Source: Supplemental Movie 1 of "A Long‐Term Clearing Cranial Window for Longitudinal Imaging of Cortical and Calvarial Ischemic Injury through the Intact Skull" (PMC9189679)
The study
The authors make the intact skull of living mice transparent with clearing solutions, then cover it with light-cured gels to keep it clear. They use this window to image blood vessels and cells in the cortex and skull, before and after ischemic injury.

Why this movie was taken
It is part of the check on whether making the window provokes inflammation. It shows the skull marrow cavity of an eight-week-old male Cx3cr1-EGFP/+ mouse with no ischemic injury, by in vivo two-photon microscopy. Green: EGFP cells, which the authors call monocytes. Red: vessels, labelled by tail-vein injection of tetramethylrhodamine-dextran (70 kDa). Blue: second-harmonic signal from skull bone. Single panel; 1024 x 1024 pixels at a stated 0.41 µm per pixel, so about 420 µm across. The matching figure covers 1 h; the movie's own duration and frame interval are not stated, and no clock or scale bar is printed. The exact bone (probably interparietal) and whether the mouse was awake are not stated for this movie.

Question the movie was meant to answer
After the window is made, do the green cells in the marrow cavity change position or shape over the recording, and if so, where?

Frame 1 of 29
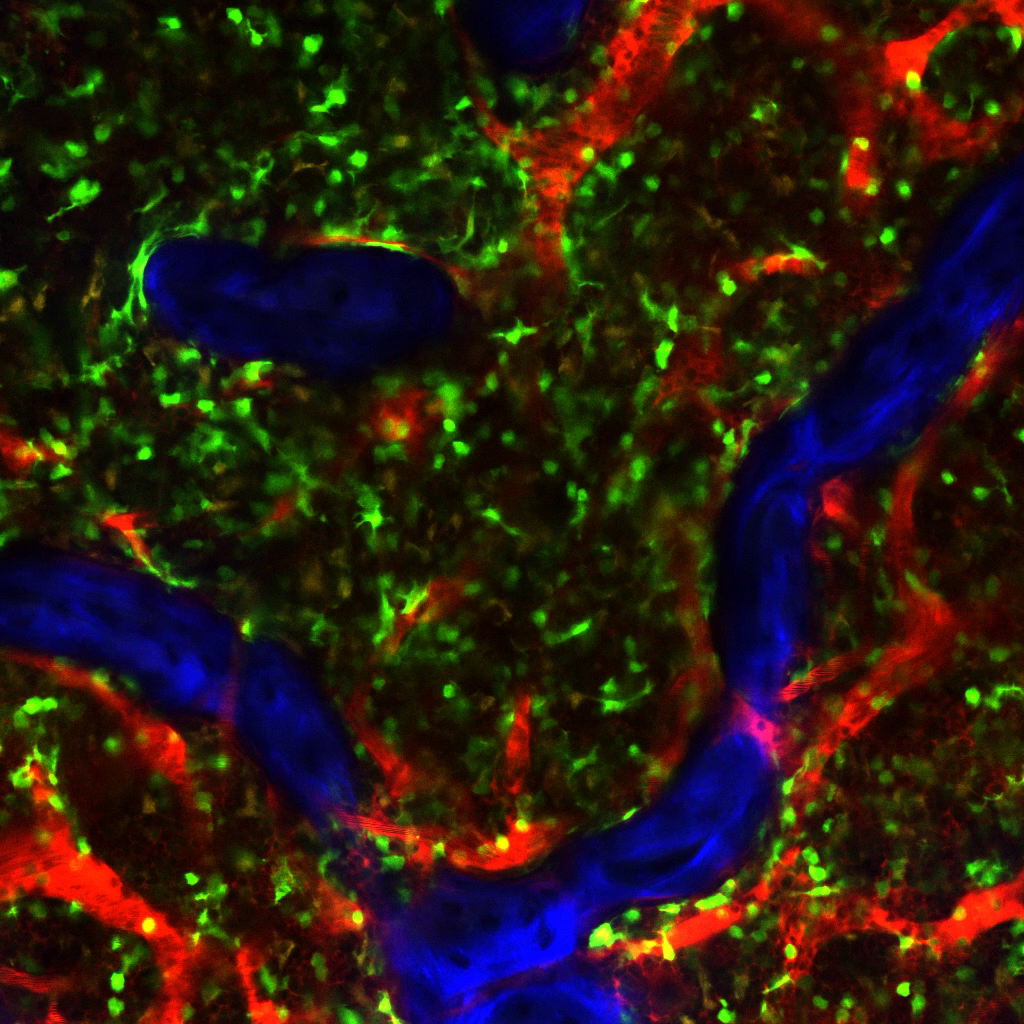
This is living skull marrow, where blood cells are made and stored among bony struts and broad, thin-walled sinusoids. Collagen's second-harmonic signal marks the struts, whose small dark gaps are probably osteocyte lacunae; dextran fills the vessels, one of which appears to pass through a break in the bone. The dark spaces between are probably packed with unlabelled haematopoietic cells.

EGFP reports Cx3cr1 promoter activity. The authors call these cells monocytes, but in other work the reporter also marks macrophages, dendritic cells and osteoclast precursors. Two shapes fit such a mixture: small round cells, probably monocytes, and branched cells with several processes, more like resident macrophages or dendritic cells. Others stretch along bone surfaces and vessel walls.

Blood is probably flowing, since fine stripes cross several vessels, as expected when unlabelled blood cells pass during scanning. Dextran is mostly confined to vessels, with a faint mesh in the nearby marrow; marrow sinusoids are normally leaky, so this need not mean injury.

Monocytes normally crawl through marrow and enter sinusoids, and inflammation can mobilise them. The movie asks whether making the window provokes such movement or shape change. EGFP cells are widespread, without one dominant cluster, but one frame cannot show whether they are moving or activated.

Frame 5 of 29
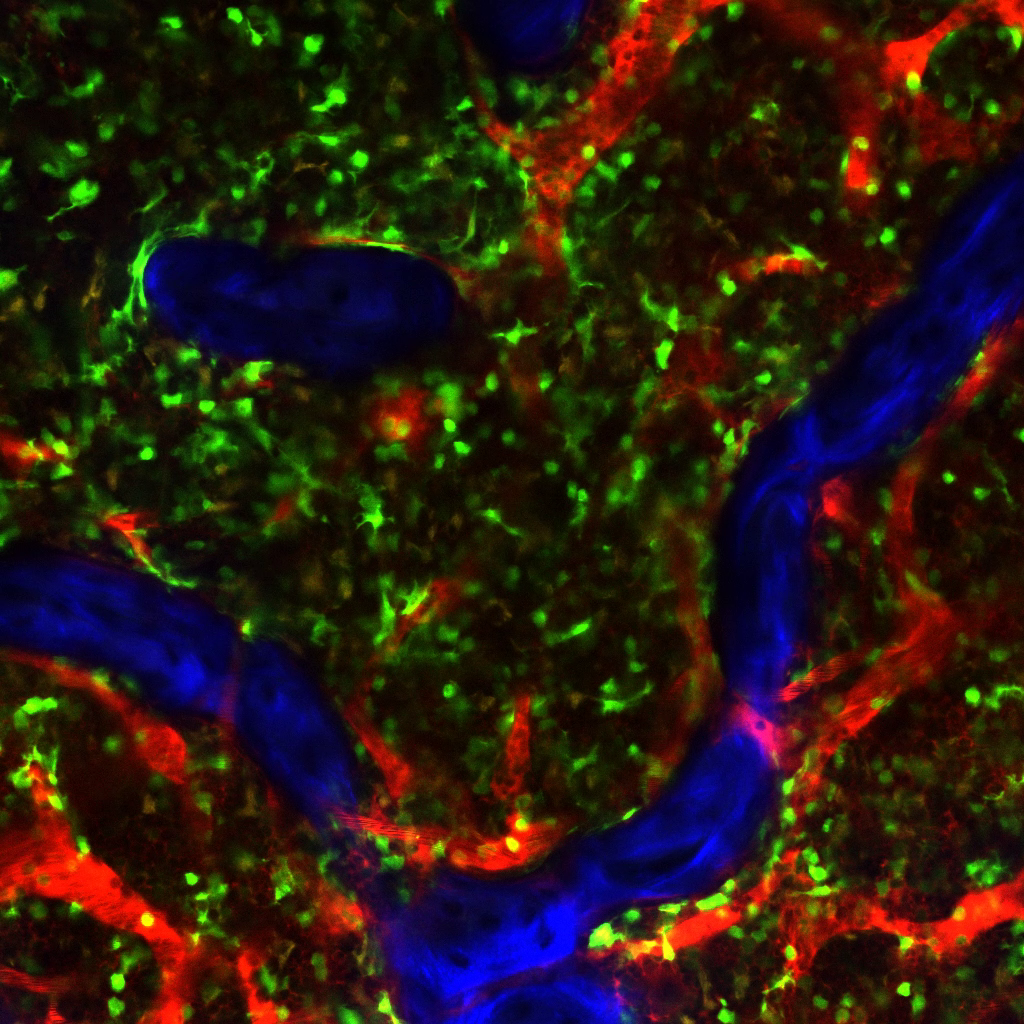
Most EGFP cells hold their positions and shapes. The branched cells keep the same processes, the cells wrapped around the bony island stay attached, and most round cells keep their neighbours. This fits resident macrophages or dendritic cells, plus monocytes retained in the marrow, where in other work CXCR4 signalling anchors them (PMC4452517). There is no mass mobilisation so far. Bone and marrow stay aligned throughout, so small displacements belong to the cells themselves.

Two exceptions lie at vessels. A bright cell beside the lower strut slips about 4 µm toward the bone while fading, and is then gone; it probably crawled or detached out of the optical section. In the sinusoid curving along that strut, the lower cell of a bright pair slides about 4 µm along the lumen while its partner stays put, so this is cell movement and not a tissue shift.

Blood flow varies more than the EGFP cells do. At the fork of the upper sinusoid, stripes give way to rounded dark shadows, probably unlabelled blood cells moving slowly enough to be resolved. In the arm above, a few shadows keep the same places along one wall, so they are more likely adherent cells or tissue pillars than traffic. Narrower vessels by the bone stay striped, suggesting faster flow there. Local slowing of this kind need not mean a clot.

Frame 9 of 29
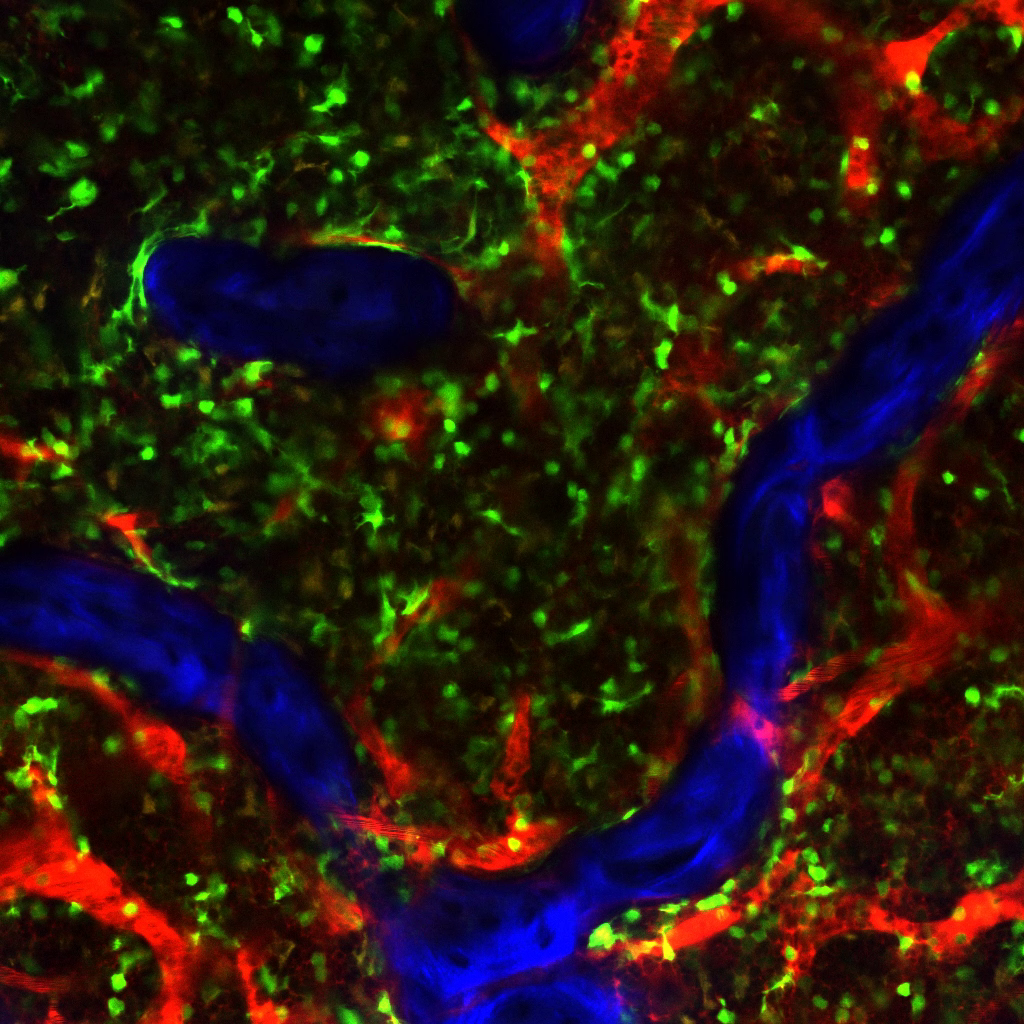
The EGFP cells are mostly staying put, both in the marrow and at vessel walls. Branched cells keep their processes, and round cells near the upper sinusoid and beside the main strut keep their neighbours. Such stability fits resident macrophages or dendritic cells and retained monocytes, with no sign yet of general activation or release into blood.

One exception is a bright round cell in the broad sinusoid below the left strut, which now sits roughly 8 µm farther along the lumen. It creeps at first and makes most of this advance at the end of the interval. It is probably a monocyte crawling along or loosely held to the endothelium, though a new arrival could replace it. Bone and neighbouring cells do not shift with it, so the movement is its own.

Blood cells still appear as dark shadows in the upper sinusoid, and the short vessel to its right now looks mottled too, so local flow keeps varying while the surrounding EGFP cells hold still.

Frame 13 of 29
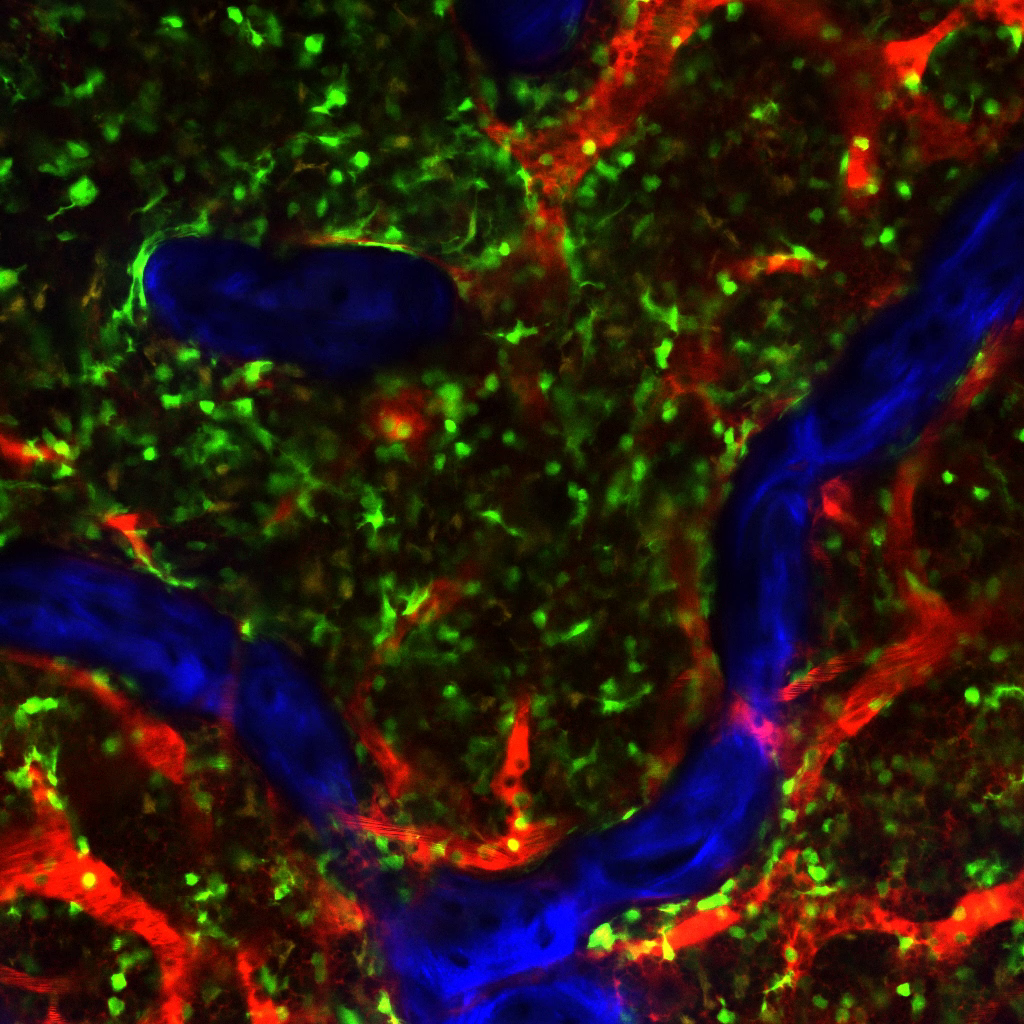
A monocyte is probably crawling inside the broad sinusoid below the left strut. The bright round EGFP cell flagged earlier now advances step by step along the lumen toward the wider part, about 20 µm in this interval and about 30 µm since the start. Its intermediate positions make one moving cell more likely than a replacement. Flowing blood would carry a free cell away between frames, so the endothelium is probably holding it by adhesion. It also brightens, perhaps as it comes into focus. Monocytes patrol vessel walls in healthy animals too (PMC5742122), so one crawler is not evidence of inflammation. A dimmer EGFP cell inside the upper sinusoid's fork also leaves one wall and starts across the lumen, while the bright cell on the opposite side shifts only about a micrometre.

In the marrow, branched cells keep their processes and bone-wrapping cells stay attached. One round cell becomes visible against a dim neighbour beside the diffuse vessel patch near the main strut, by moving or coming into focus.

The short upright vessel above the lower strut goes from mottled to filled with dextran within about two frames, probably because unlabelled cells leave it or stop entering. One round shadow stays in its narrow lower part.

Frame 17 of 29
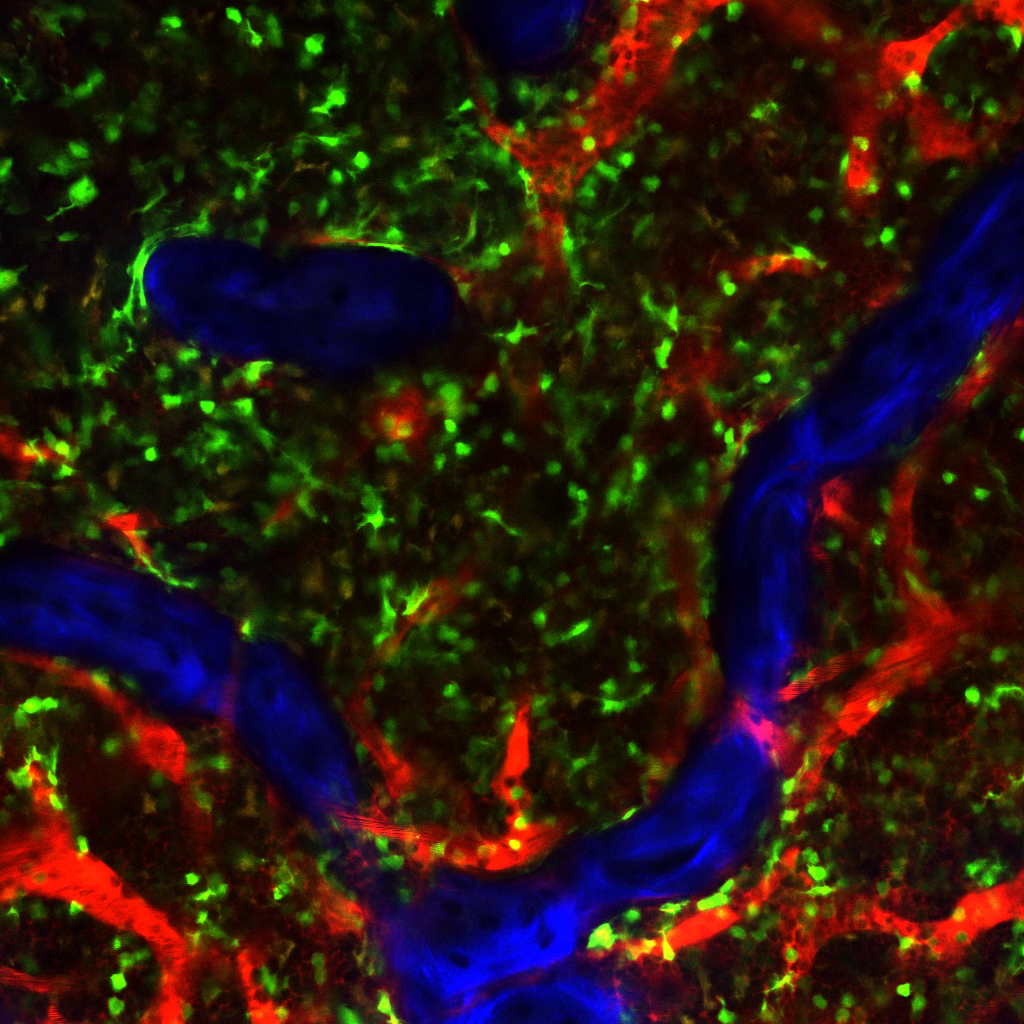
The crawling monocyte has probably let go of the endothelium or moved out of the optical section. It is still in the broad sinusoid below the left strut early in the interval, then disappears from the lumen, with no matching EGFP cell farther along. Detachment into flow would remove a loosely held cell this abruptly, but the frames do not show it being carried away.

Other vessel-associated cells are moving too. The dimmer EGFP cell in the upper sinusoid's fork, if it is the same one, makes a long step across the lumen and then lingers near the far wall. The bright cell at that fork creeps on by about 1.5 µm. In the upright vessel, an EGFP cell that had lain in a side pocket of the narrow lower part shifts about 5 µm into the dextran column and stays there. It may be a monocyte entering the lumen, though one optical section cannot show whether the pocket was already part of the vessel.

Movement is therefore most evident at vessels. In the marrow, branched cells keep their processes, bone-wrapping cells stay attached and most round cells keep their neighbours, which argues against widespread activation. The upright vessel's main chamber loses its last round shadows, while the one in its narrow part has not moved, so that shadow is probably a lodged or adherent cell or a tissue pillar.

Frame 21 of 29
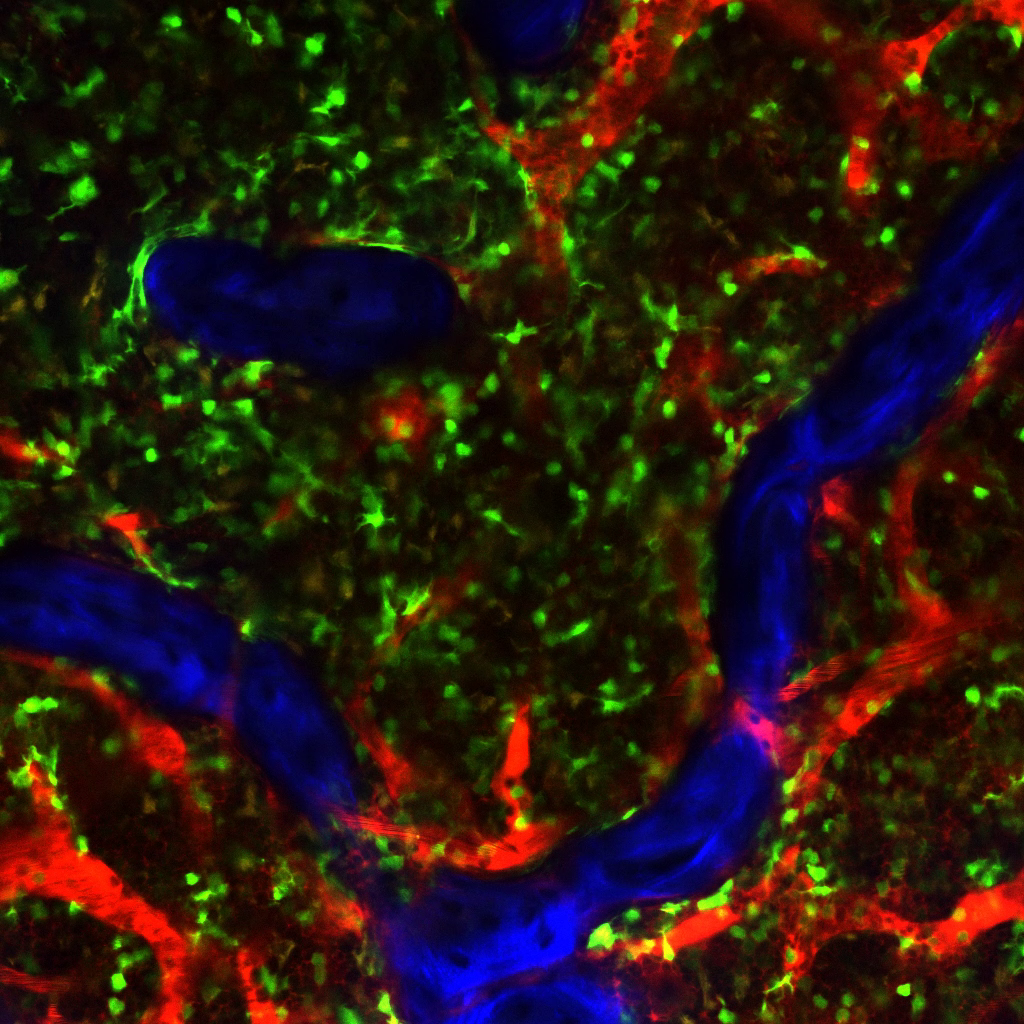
The marrow's EGFP cells are again holding still, while blood moves past them. In the cavity beside the upper part of the main strut, branched cells keep the same processes, and round cells stay beside the same neighbours and vessels. This persistence fits resident macrophages or dendritic cells and retained monocytes.

At the vessels, one cell is lost and another creeps. The bright lower cell of the pair at the foot of the upright vessel shrinks and then disappears while its partner stays, so it probably detached or moved out of the optical section. The round cell at the upper sinusoid's fork moves about 1.3 µm farther from its starting point. So slow a movement, within flowing blood, suggests a cell adhering to the vessel and creeping. No crawler has reappeared below the left strut.

The EGFP cell and the round shadow stay lodged in the narrow part of the upright vessel, whose chamber remains filled with dextran and nearly free of shadows. Elsewhere dark shadows, probably unlabelled blood cells, still stand out in the upper sinusoid, and stripes persist in the narrow vessel behind the main strut, suggesting brisk flow there.

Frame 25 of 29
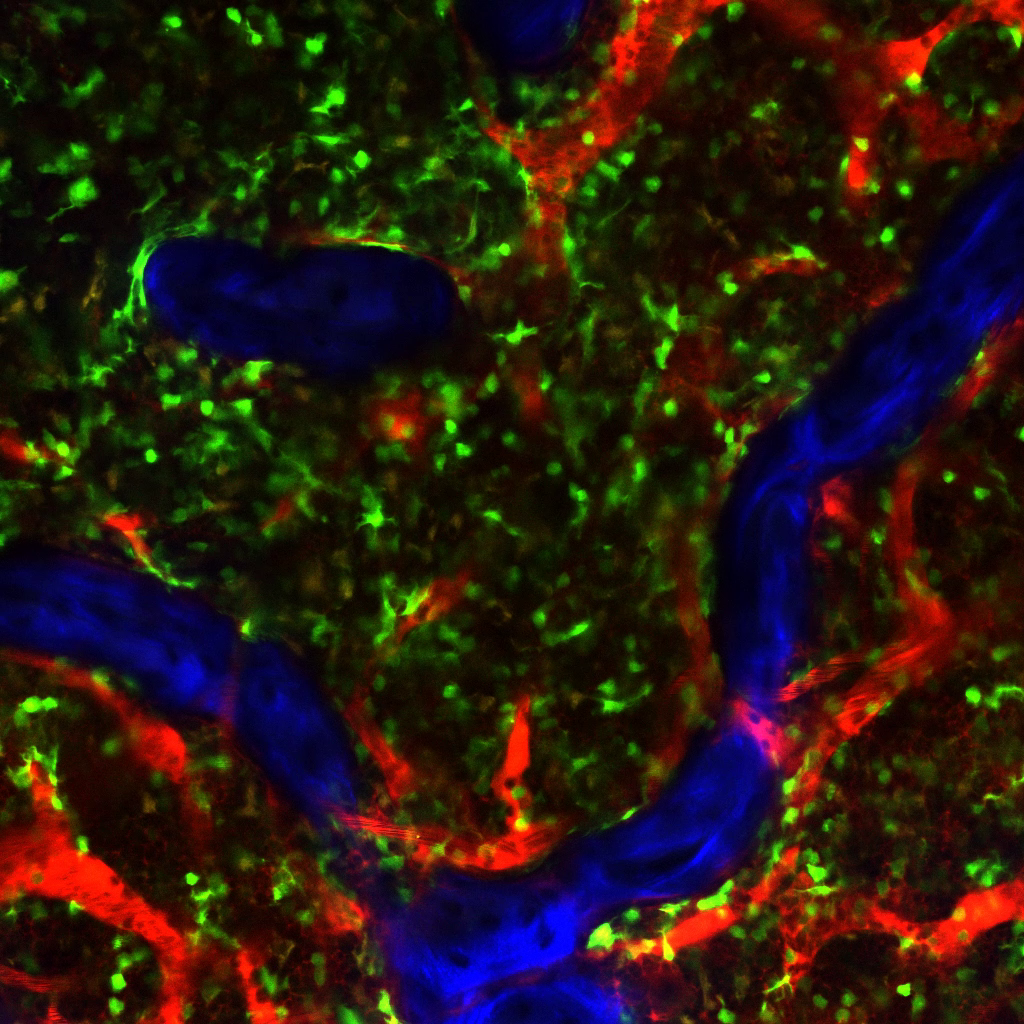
Plasma and blood cells keep redistributing through the marrow vessels while the EGFP cells stay in place. Dextran brightens steadily in a blurred vessel segment below the upper sinusoid and fades in the diffuse vessel patch nearer the main strut; the sinusoid's stem brightens only for a single frame. Since neighbours change in opposite directions and the adjacent EGFP cells stay equally sharp, local shifts in blood-cell crowding are more likely than a change in total dye or focus, though a small movement of the vessels in depth could contribute. Dark shadows, probably unlabelled blood cells, still pass through the fork.

The round EGFP cell at that fork moves less than a micrometre despite the changing blood around it, but has now crept about 6 µm since the start, so it is probably adhering and migrating slowly. In the vessel behind the main strut, where a round EGFP cell has long sat against the wall, a second, dim one becomes visible about 15 µm away on the side away from the break in the bone.

In the marrow, the star-shaped cells keep their processes and the cells hugging the bony island stay attached. No general activation is visible, and no crawler has returned below the left strut.

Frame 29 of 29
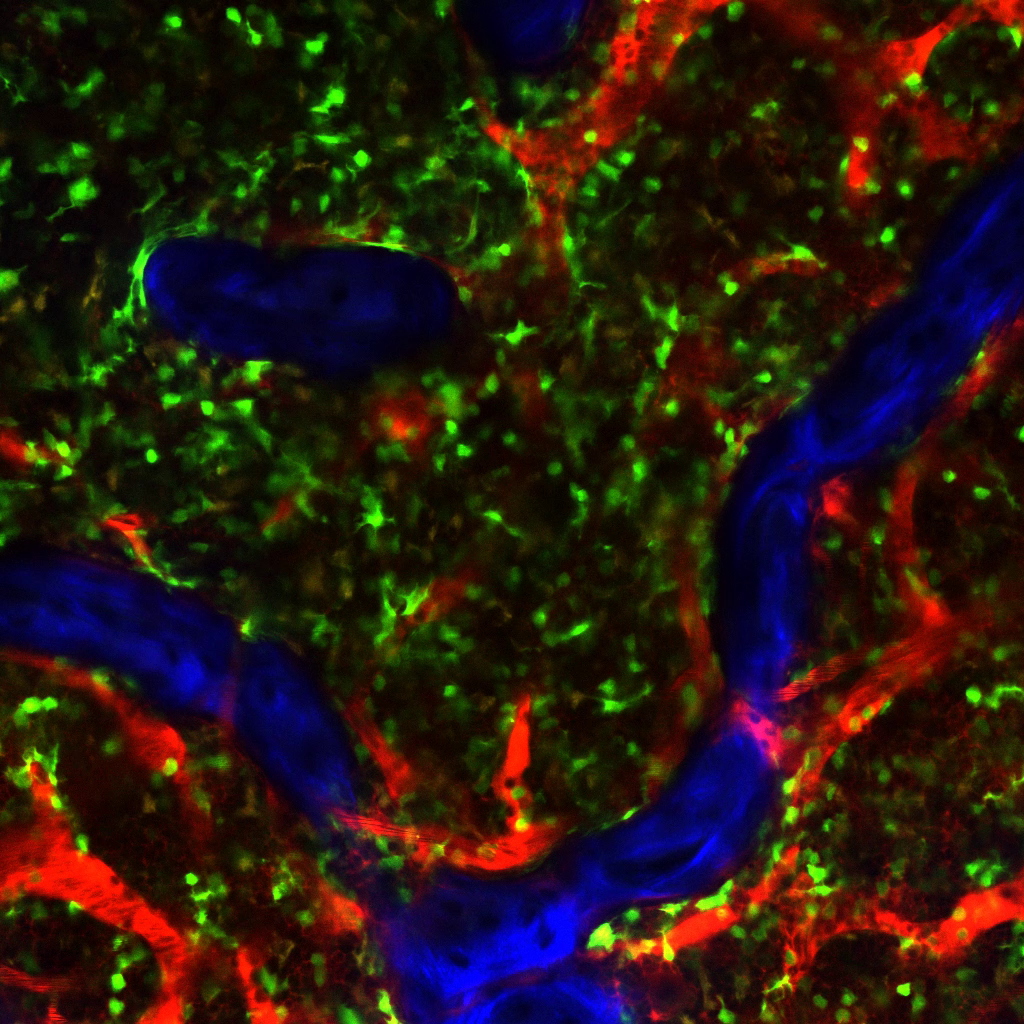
Monocytes are probably arriving and crawling inside vessels, while the marrow's EGFP population stays put. In the vessel behind the main strut, just beyond the break in the bone, the newcomer brightens and draws alongside the round EGFP cell already held at the wall. Two cells then move toward the break, the leading one ending about 10 µm beyond the resident's place. Because they overlap, the frames do not show which cell leads. Flow would sweep free cells away, so wall crawling or slow rolling is more likely. Another bright round cell appears abruptly in the dead-end-looking vessel beside the left strut and stays near its wall, drifting only about 2 µm. It lies more than 50 µm from where the crawler was lost, so it is probably a separate arrival.

The cell at the upper sinusoid's fork creeps on slightly, and the EGFP cell and round shadow remain lodged in the upright vessel's narrow part.

Branched and bone-wrapping cells keep their positions and processes to the end. Visible movement is thus local and mainly intravascular, compatible with normal patrolling and without general activation, though this movie has no untreated comparison.

